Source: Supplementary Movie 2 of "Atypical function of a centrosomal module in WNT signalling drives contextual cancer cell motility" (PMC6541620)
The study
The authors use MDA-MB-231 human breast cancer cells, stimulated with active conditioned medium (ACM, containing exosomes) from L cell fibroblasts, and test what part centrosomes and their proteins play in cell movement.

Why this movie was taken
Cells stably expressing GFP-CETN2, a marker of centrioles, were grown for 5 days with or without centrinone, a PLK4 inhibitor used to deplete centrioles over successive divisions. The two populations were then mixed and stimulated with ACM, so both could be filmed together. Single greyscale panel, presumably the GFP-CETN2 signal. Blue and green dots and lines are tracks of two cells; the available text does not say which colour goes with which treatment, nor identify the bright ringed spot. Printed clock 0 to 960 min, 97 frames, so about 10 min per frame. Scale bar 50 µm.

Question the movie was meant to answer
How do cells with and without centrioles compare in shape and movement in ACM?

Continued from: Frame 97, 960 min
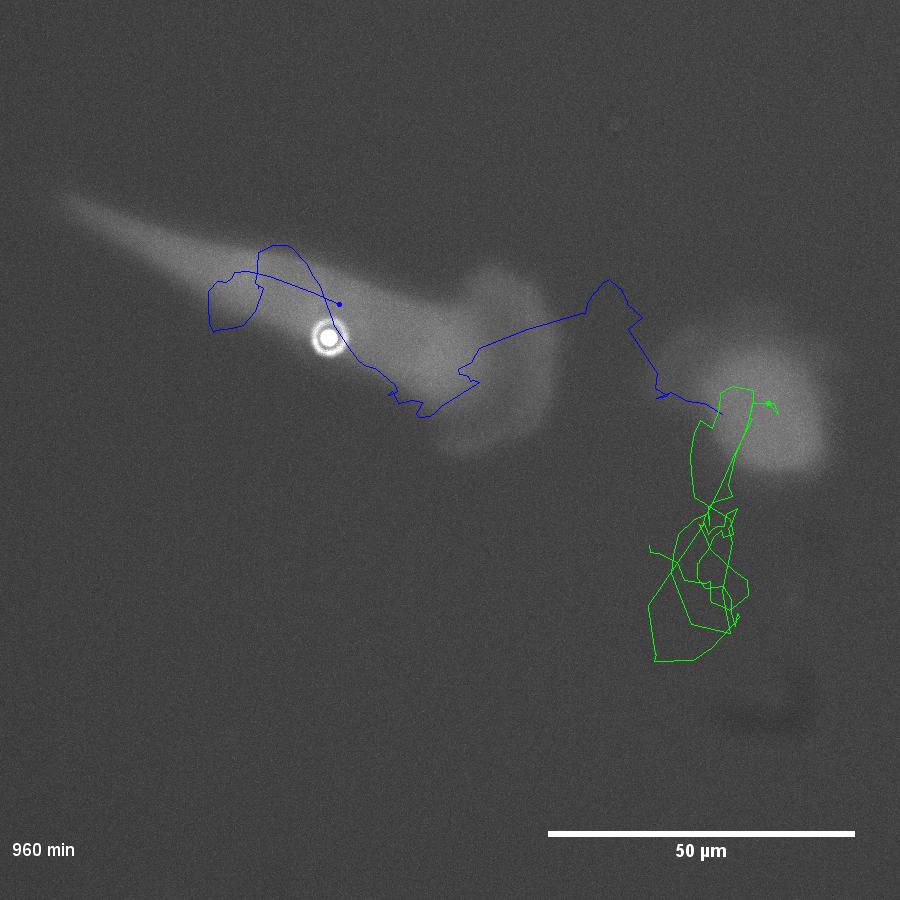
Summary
Both cells crawl by cycles of front extension, traction and rear release, and change course when opposing fronts compete. Rear release probably combines adhesion failure with myosin contraction, though neither is labelled.

The ringed-spot cell keeps wide lamellae, covers roughly twice the neighbour's area and stretches between its fronts. It resolves one contest by about 250 min and its track advances about 18 µm by 280. It stalls, then stretches again from about 400 to 550 min, and its rear snaps in at 630-640. A triangular body at 750 min releases one corner by 790. A last contest stretches it to about 85-90 µm by 920-940 min, then the front toward the neighbour wins by 960.

The neighbour cycles faster: it stretches, recoils into a compact disc and respreads in a new direction (250-300, 400-410, 530-540, 800, 890-920 min). Neither cell divides. From the drawn tracks, the neighbour travels roughly 250 µm for 30 µm net, the ringed-spot cell roughly 180 µm for 65 µm net.

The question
The movie answers this partly. A GFP-CETN2 pinpoint, at times apparently two, recurs near the middle of the neighbour (520-540 and 610-660 min) and moves with it, so this cell probably has centrioles. No such point appears in the ringed-spot cell in any frame, which makes it the likelier centrinone-treated cell. That is an inference: glare or focus could hide a centriole, the ringed spot is unidentified, and the track colours are not explained.

On that reading, the cell without visible centrioles is larger, longer and more persistent (480, 750 and 960 min), while the cell with them is more compact, rounds repeatedly and retraces its path (250, 480 and 960 min). Both extend lamellae, restore a dominant front and keep moving, so crawling and elongation in ACM do not seem to require centrioles. One cell of each kind cannot separate treatment from ordinary variation. This movie has no unstimulated control. In the paper's Supplementary Movie 1, three cells in plain medium strayed only about 6-17 µm from their starts over the same 960 min, while two in ACM strayed about 50-70 µm and also stretched between opposing fronts. Both cells here therefore move like stimulated cells.

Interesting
First, the neighbour repeatedly reuses its own ground (280-400, 640-680, 820-920 min). It may follow matrix or exosome deposits it left, or simply turn often in a small area. The retracing is clear; the cause is a guess. Labelling fibronectin and exosomes, then comparing turns with simulated random walks, would test it.

Second, the spot makes large forward moves as the ringed-spot cell's rear withdraws or loses its lamella (760-770 and 940-950 min). It also overhangs the edge of the cell body at 570-590 min, so it may be an aggregate or particle near the surface, carried by contraction-driven flow. Confidence is low to moderate, because it also hops at other times. Co-imaging pericentrin and inert tracer beads, with and without blebbistatin, would identify the spot and test flow.

Third, two-front contests last longer in the ringed-spot cell and often end gradually, whereas the neighbour tends to snap free. In retinal epithelial cells, loss of centrosomes raised Rac1 activity, spreading, adhesion and the number of protrusions, but made migration faster and less persistent (PMC6369537). The broad, many-fronted, slowly releasing ringed-spot cell fits the first part of that pattern and its greater persistence does not. The difference is fairly clear in this pair, its cause unknown. Paxillin and microtubule imaging with traction force microscopy, across many cells of confirmed centriole number, would test it.

